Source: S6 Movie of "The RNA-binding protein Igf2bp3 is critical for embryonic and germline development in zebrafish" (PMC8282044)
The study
The authors compare wild-type zebrafish embryos with embryos carrying mutations in igf2bp3, and examine early development and the primordial germ cells (PGCs), the migrating precursors of eggs and sperm.

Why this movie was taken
It is the mutant half of a pair; S5 Movie shows wild type. The embryo is maternal-zygotic igf2bp3 la659Tg (retroviral insertion in intron 1, lacking both the mother's and its own normal gene copies), imaged live around bud stage, about 10 h after fertilisation. Injected RNA for farnesylated EGFP with a nos1 3'UTR labels PGC membranes, shown in grey. Single panel; the yellow arrow points towards the embryonic midline (right). The methods for this assay give spinning disk imaging, a 60X objective, maximum projections of 0.5 µm z-steps, and 10 s intervals for 2-10 min; there are 60 frames, with no printed clock or scale bar.

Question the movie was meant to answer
How do the surfaces and protrusions of PGCs behave over time in this mutant, and how are they oriented relative to the midline?

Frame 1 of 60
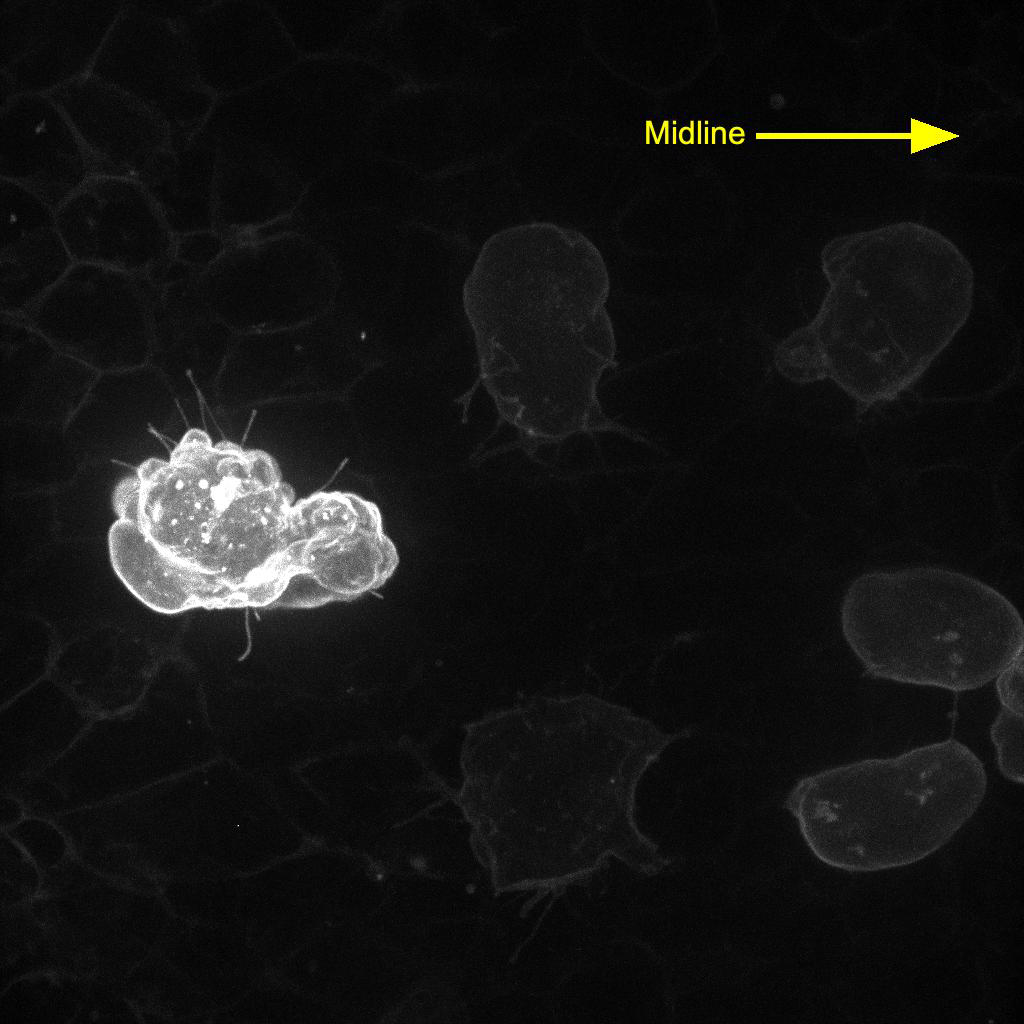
The bright cell is a primordial germ cell, and it is covered in rounded protrusions with no single clear front. The nos1 3'UTR explains why it stands out: in zebrafish, miR-430 helps clear such RNA from somatic cells, while germ cells protect it. The dim surrounding cells, some tightly packed and some loose with thin processes, are probably somatic cells retaining a little farnesylated EGFP.

In wild-type embryos, PGCs migrate using blebs: actomyosin contraction raises internal pressure, membrane detaches from the cortex and cytoplasm inflates it, then a new cortex forms. Cxcl12a, sensed through Cxcr4b, biases blebbing to the leading edge, and thin filopodia help sense the cue. This movie asks whether PGCs keep that polarity toward the midline without maternal and zygotic Igf2bp3, which binds RNAs and may affect their stability or translation.

Here small blebs crowd one flank of the cell, a broad smooth bulge occupies the end away from the midline, and a lobed extension points toward it. Filopodia project from opposite sides. Bright internal spots are probably endosomal or Golgi membranes. The lobe appears continuous with the body, though a projection cannot exclude a second overlapping PGC. One frame cannot show which bulges are growing or retracting, nor whether the cell is migrating.

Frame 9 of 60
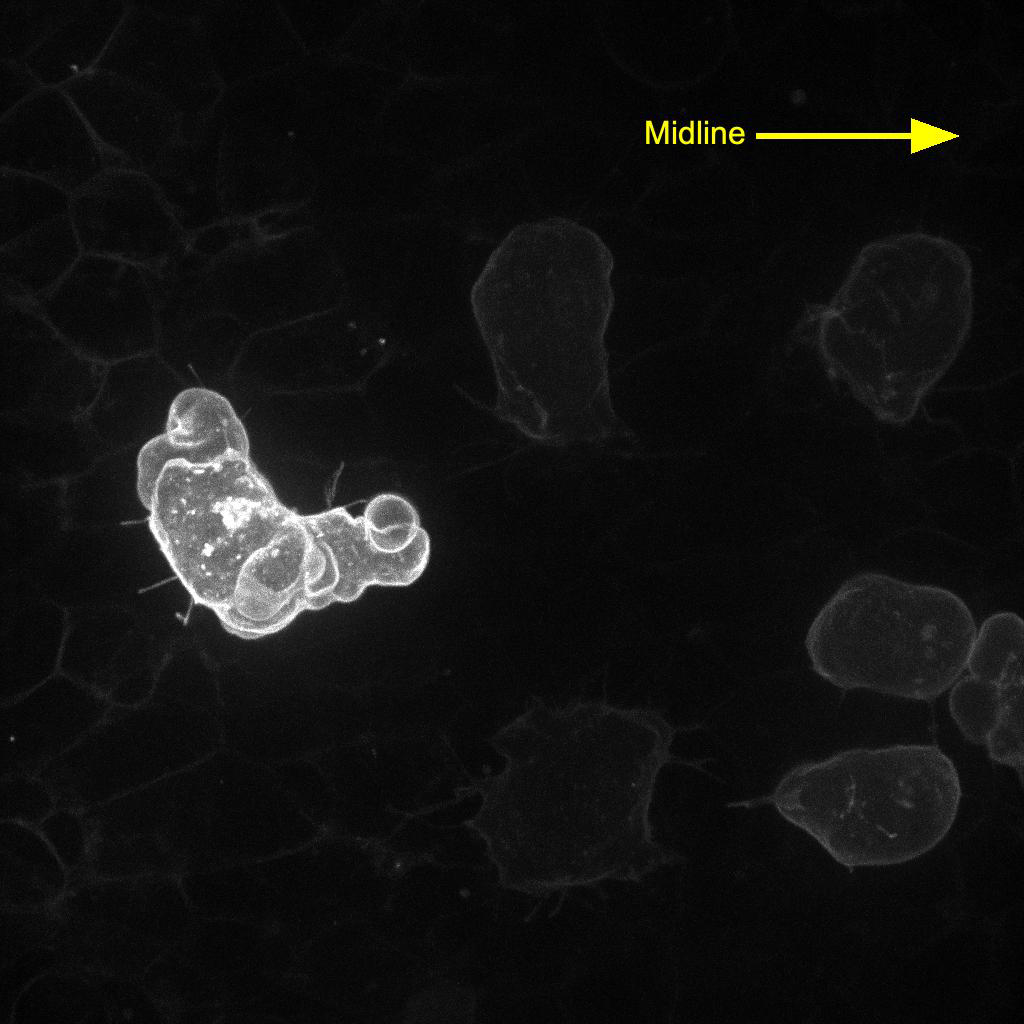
The PGC is blebbing vigorously at several sites at once, so pressure-driven protrusion still works without Igf2bp3, but it is not confined to one front. Over eight intervals (about 80 s if frames are 10 s apart), the smooth bulge at the end away from the midline is lost as large blebs form on the adjacent flank. One becomes a narrow two-lobed extension, shrinks to a cluster of small blebs, and is followed by another broad bleb. Meanwhile, the midline-facing lobe lengthens slightly and repeatedly buds new rounded blebs at its tip, and others swell on the opposite flank.

Such turnover fits local cortical detachment, inflation, then rebuilding of a contractile cortex that retracts the bleb. Competing blebs probably divide the cytoplasmic flow: the main body and its bright internal membranes advance little. The midline lobe stays attached throughout, favouring one cell without excluding two. One mutant cell over this span cannot show whether the poor focus results from losing Igf2bp3.

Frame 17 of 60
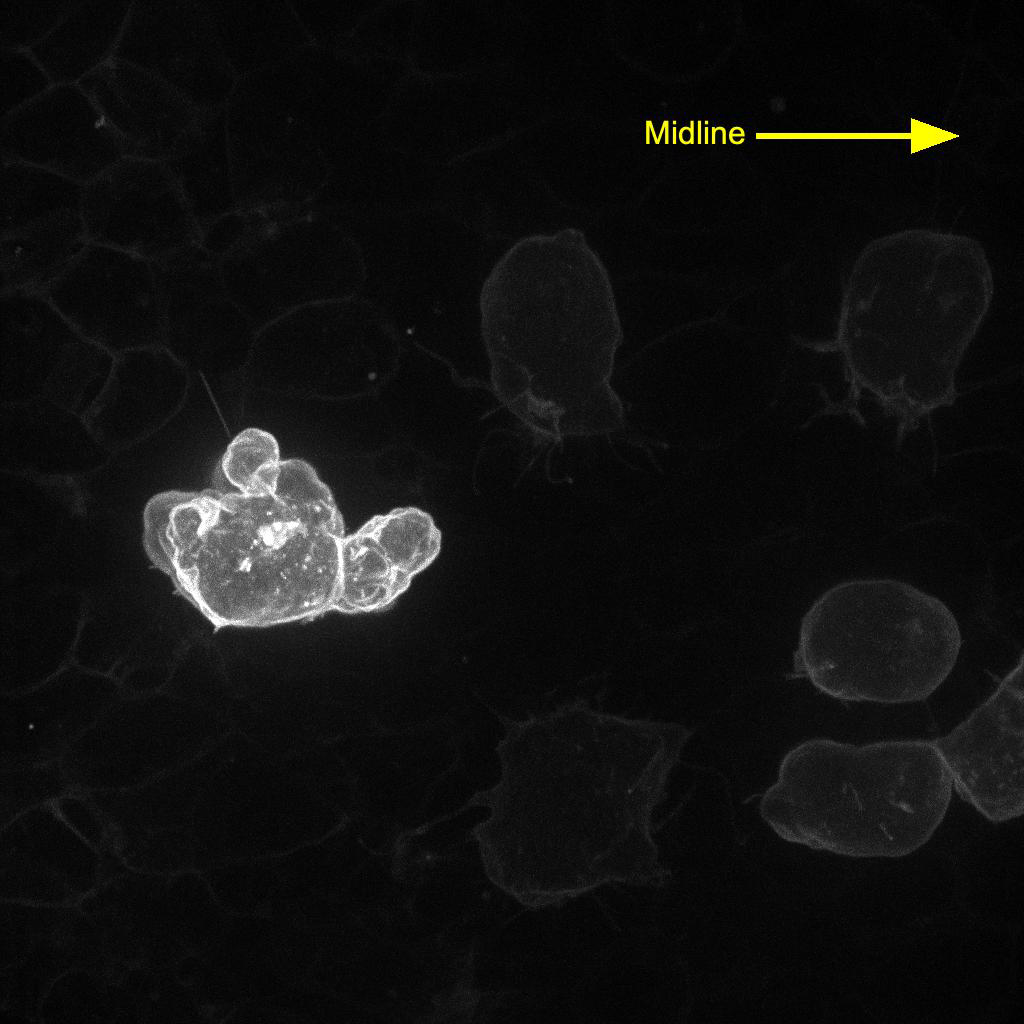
The PGC keeps blebbing on several faces, and its pressure is still not channelled into one stable front. Over another eight intervals (about 80 s if 10 s apart), the midline-facing lobe retracts into a small folded cluster, re-inflates quickly as a smooth bleb, then subdivides and wrinkles. Blebs also swell and crumple at the opposite end, while the flank extension shrinks, splits, and briefly becomes a bulb on a narrow stalk before shortening.

Smooth, dimmer bulges probably carry freshly unfolded membrane; bright creases suggest excess membrane gathered as a rebuilt cortex contracts. The cell body rounds up and its internal membranes shift modestly toward the midline, but the lobe tip gains little, so this looks more like reshaping than sustained migration.

A sharp membrane line now crosses the lobe's base, and the bright internal membranes stay behind it. It may be a constricted neck that limits cytoplasmic flow, but a boundary with a second cell or fragment is possible, weakening the earlier one-cell inference.

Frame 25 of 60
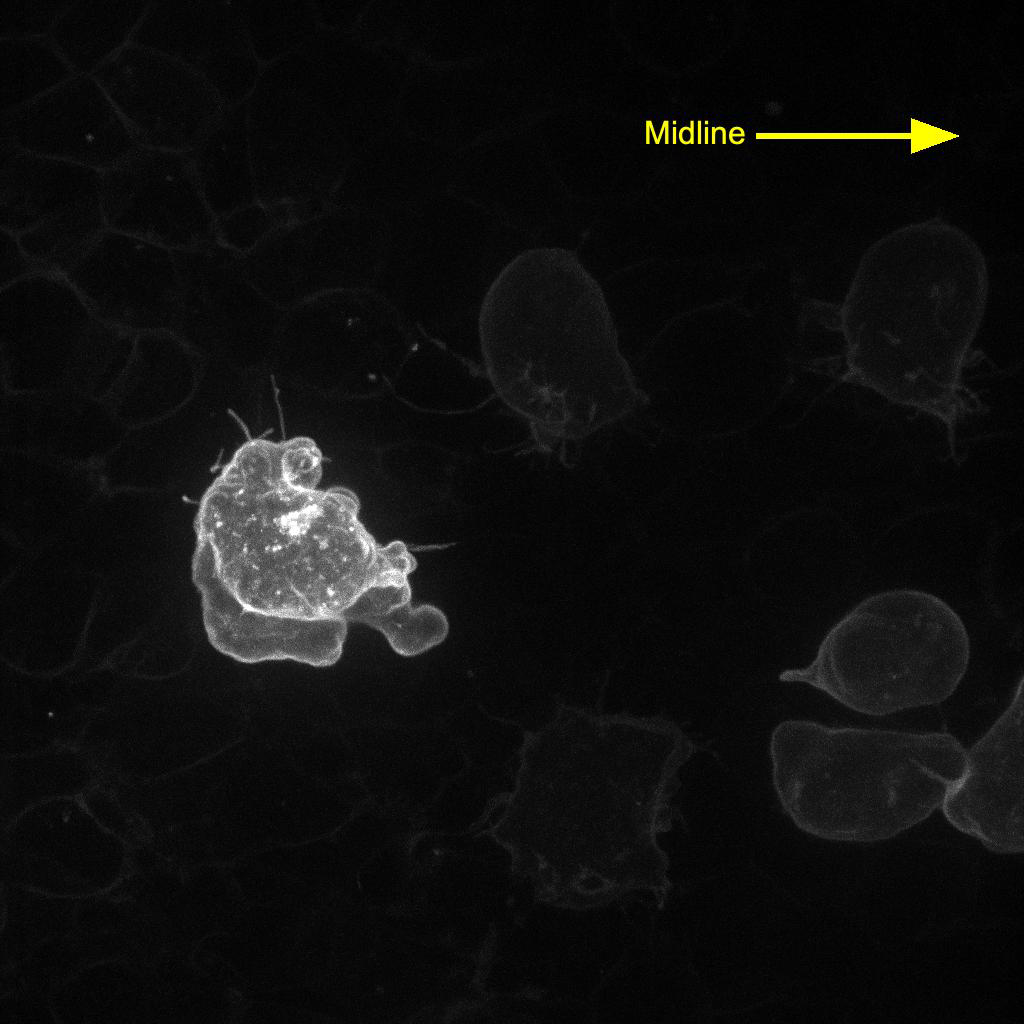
The PGC shifts its main blebbing site around its circumference, so pressure release is still changing direction rather than settling toward the midline. Blebs on one flank first swell and divide into several globes, then shrink to small knobs edged by filopodia. A broad, smooth bleb then expands from the side away from the midline around to the opposite flank. It contains few of the bright internal membranes, as expected if cytosol enters faster than organelles. This travelling bulge resembles circus movements in other blebbing cells, where detachment spreads along the cortex while the trailing part heals; that mechanism is a guess here.

The midline lobe shortens into a taper continuous with the body, losing its sharp basal line, which again favours one cell with a transient neck. New blebs form there, one becoming a stalked bulb. What looks like a single filopodium points toward the midline for about 70 s, longer than the 28 s average for front filopodia in wild-type PGCs (PMC4397908), so it behaves unlike a typical, rapidly turning-over sensing filopodium. The internal membranes shift modestly toward the midline, but only about as far as the packed cells behind the PGC, so tissue movement could carry the body here; the leading tip gains little.

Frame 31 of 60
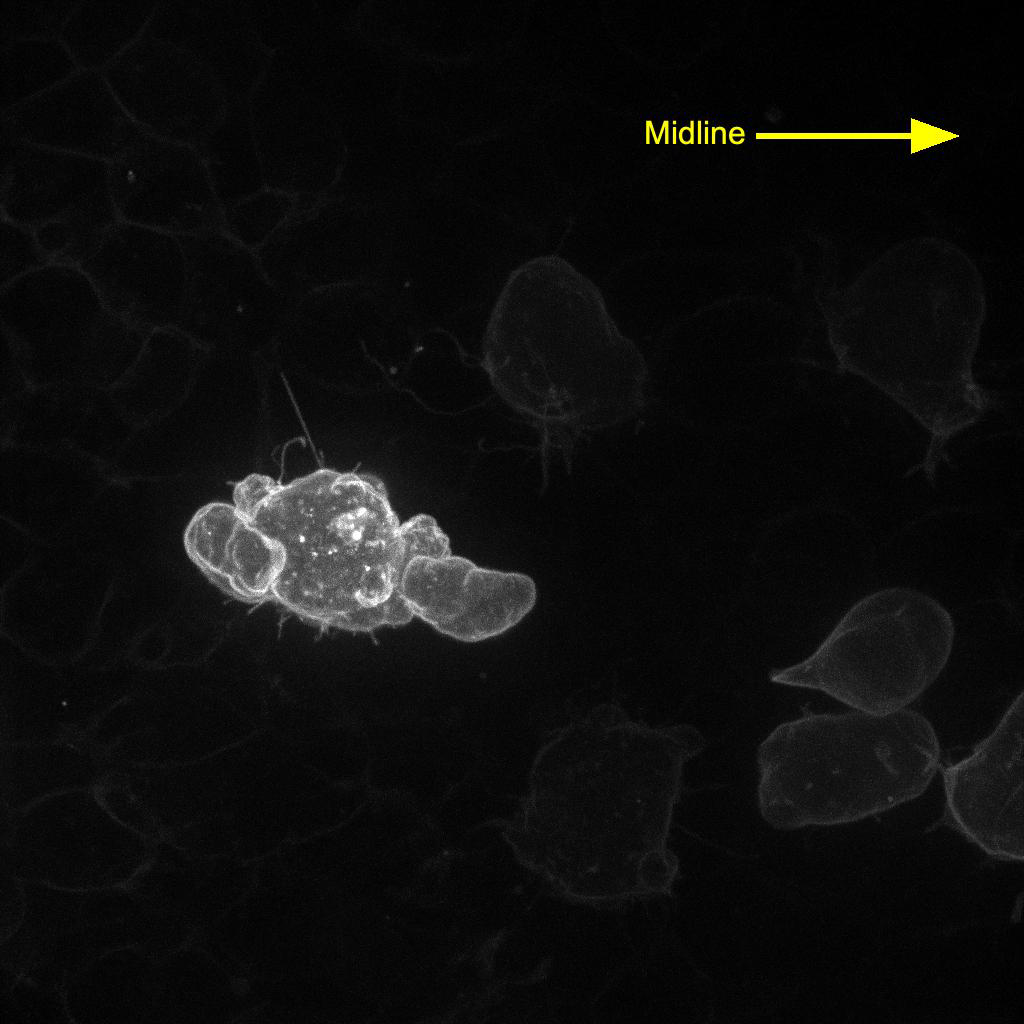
The PGC now vents pressure from two opposite ends at once, one toward the midline and one away from it, so its blebbing is roughly bipolar rather than led by one front. Over six intervals (about 60 s at 10 s each), the broad flank bleb crumples where it stood, leaving short spikes that are filopodia or retraction fibres. Separate blebs then inflate at the end away from the midline, which fits new detachment sites and weakens my circus-movement guess.

The midline-facing corner keeps a few small round blebs throughout, then fires harder: a large round bleb appears within one interval, a second joins it, and by the current frame a long, smooth, creased extension stands there while its neighbour shrivels. The opposing blebs fold, as if their cortex is re-forming.

The body and its internal membranes now move clearly toward the midline, several times farther than nearby cells, and the tip gains ground. That is a real advance, but the opposing blebs probably divert cytoplasm from it. The most prominent filopodium points sideways, not toward the midline.

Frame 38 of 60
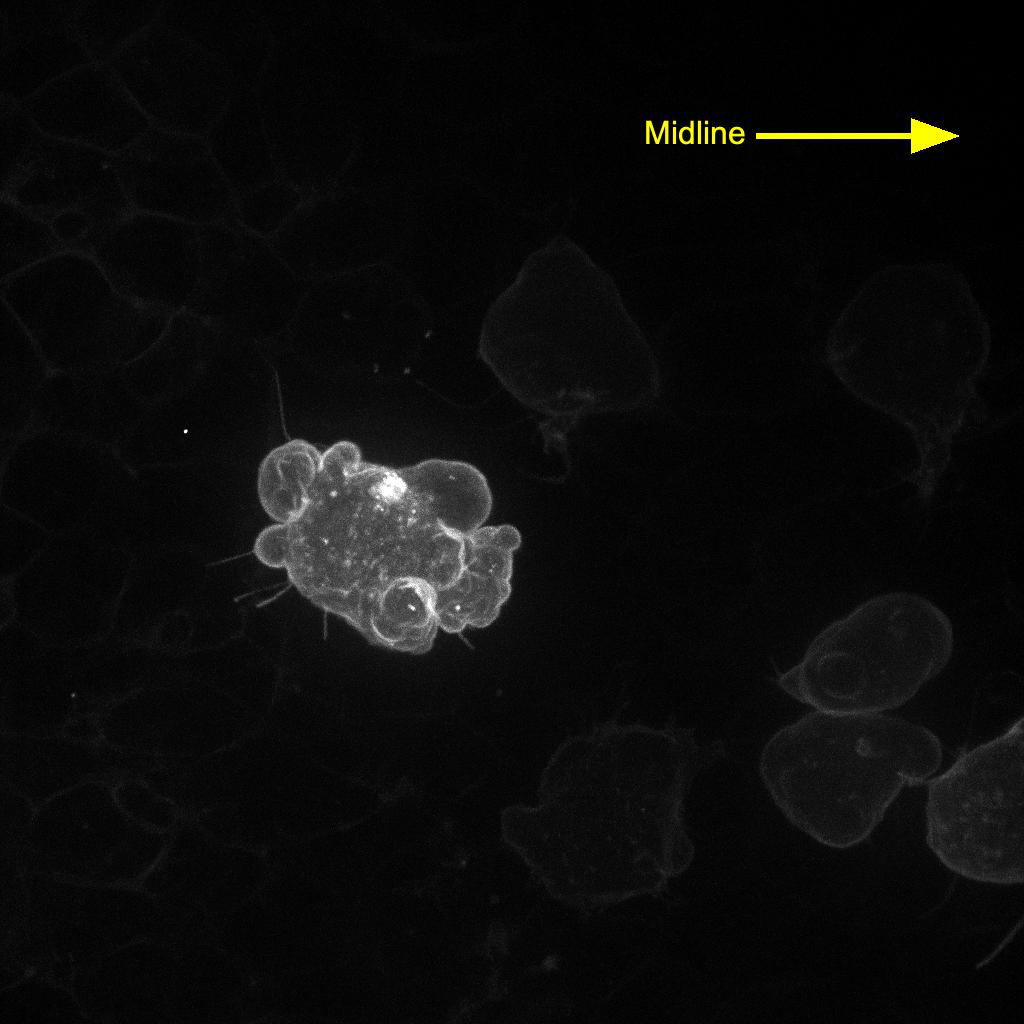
The PGC loses its long midline-directed extension, yet replacement blebs hold its leading edge almost where it was while its body keeps inching that way, so most of the gain in my last note survives the collapse. Over seven intervals (about 70 s at 10 s each), the extension holds briefly, then crumples into a wrinkled point as a new bleb swells beside its base, and the leading edge falls back. That bleb rounds up, and another large bleb inflates toward the midline and regains the ground, then shrinks into a scalloped, knobbed lobe as a smooth bleb opens on the next flank.

The rear blebs fold back into the body, and that edge moves clearly toward the midline past nearby cells. Cortical contraction there probably pushes cytoplasm forward. But blebs still form on the flank and rear, where one becomes a persistent folded bulb and a new small one appears.

The sideways filopodium barely moves at its tip while its base ends up near the rear, suggesting anchorage. The straight spikes trailing behind may be retraction fibres rather than cue-seeking filopodia.

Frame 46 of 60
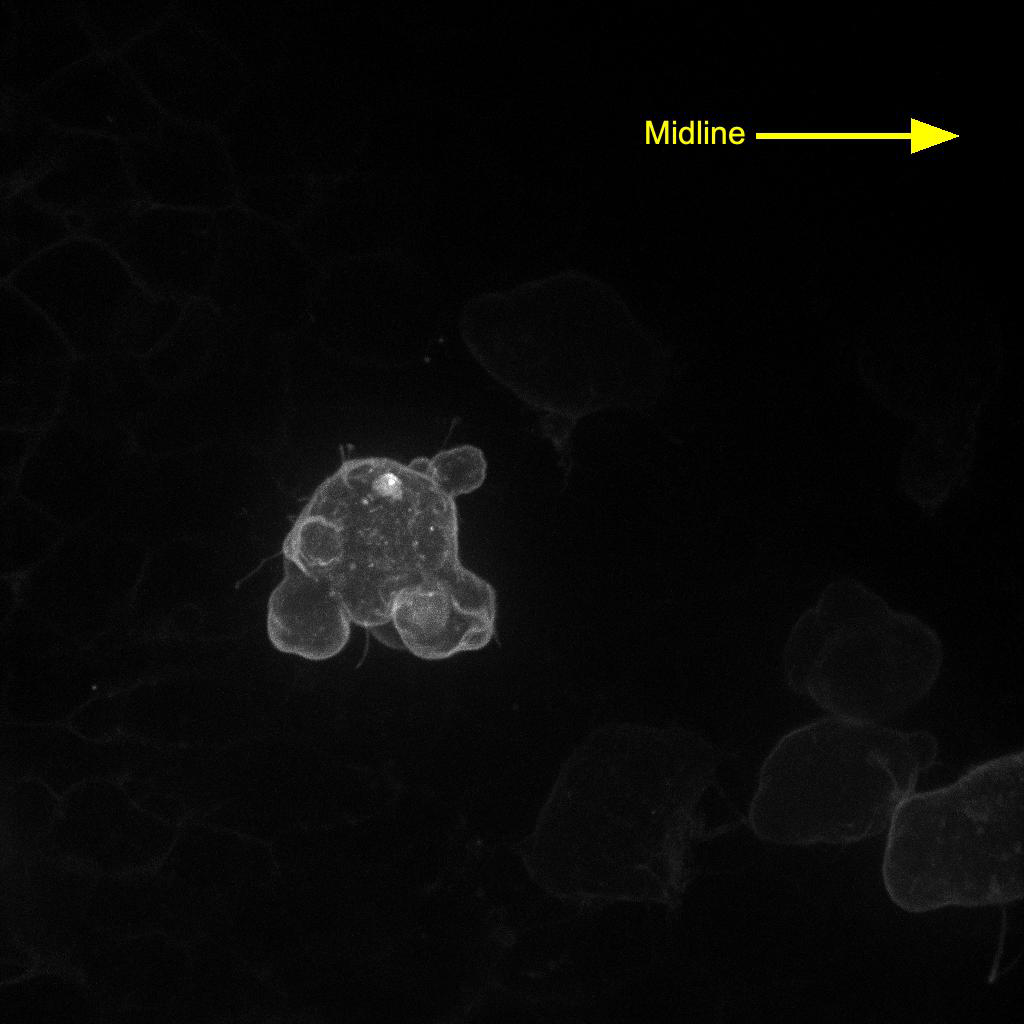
The PGC briefly blebs around almost its whole circumference, then throws out one dominant extension, but gains no net ground toward the midline. Over eight intervals (about 80 s at 10 s each), the midline lobe crumples while smooth blebs inflate on the rear and both flanks. A long, tapered extension then forms obliquely, partly toward the midline and partly sideways, at the same time as a large rear bleb. Two intervals after its longest, it has collapsed into rounded, folded blebs, while a stalked bulb appears at the other midline-facing corner.

The bright internal membranes end almost where they began and the leading tip falls back, so the body's earlier advance has stalled. Wild-type PGCs also pass through apolar phases, protruding on all sides without migrating (PMC8260996), so this stall alone need not be a mutant defect. Probably the extension's cortex recontracted before enough cytoplasm could follow.

The sideways filopodium bends, its tip drifts toward the midline, and it shortens to a stub, so my suggestion of firm anchorage looks doubtful. Apparently the same one has lasted over two minutes, against about 50 s on average for rear filopodia in wild-type PGCs (PMC4397908).

A second brightly labelled cell, probably another PGC, pushes a smooth, rounded protrusion into view behind this one for about 40 s, then withdraws it.

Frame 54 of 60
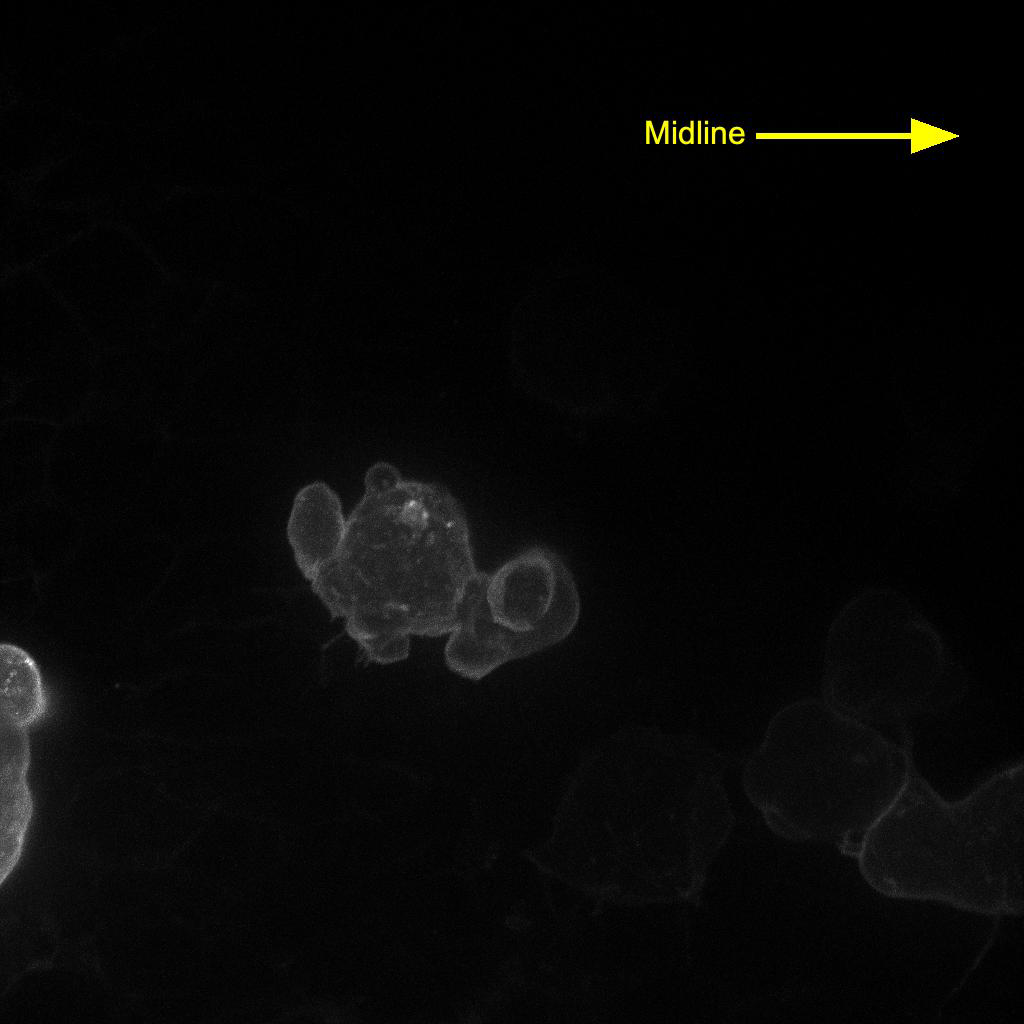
The PGC keeps a midline-side protrusion alive by adding bleb after bleb, but its body still does not follow convincingly. Within about three intervals (roughly 30 s at 10 s each), the folded blebs there become a large wrinkled extension; it falls back slightly, re-inflates more smoothly toward the midline, and now carries another rounded bleb. Its tip gains ground, while the bright internal membranes shift only about as much as several nearby cells, so tissue or stage drift could explain the body's movement. A narrow neck may slow the flow of cytoplasm into the lobe.

Competing blebs persist: the rear bleb collapses into a spiky edge, a flank bleb swells and shrinks, and an elongated bleb then opens at the rear.

A rear-pointing filopodium stretches while its tip stays nearly still, fitting a retraction fibre; its later disappearance may partly reflect overall dimming.

The probable second PGC returns from the side away from the midline with larger blebs and now stays in view, though too little of it shows to judge its polarity.

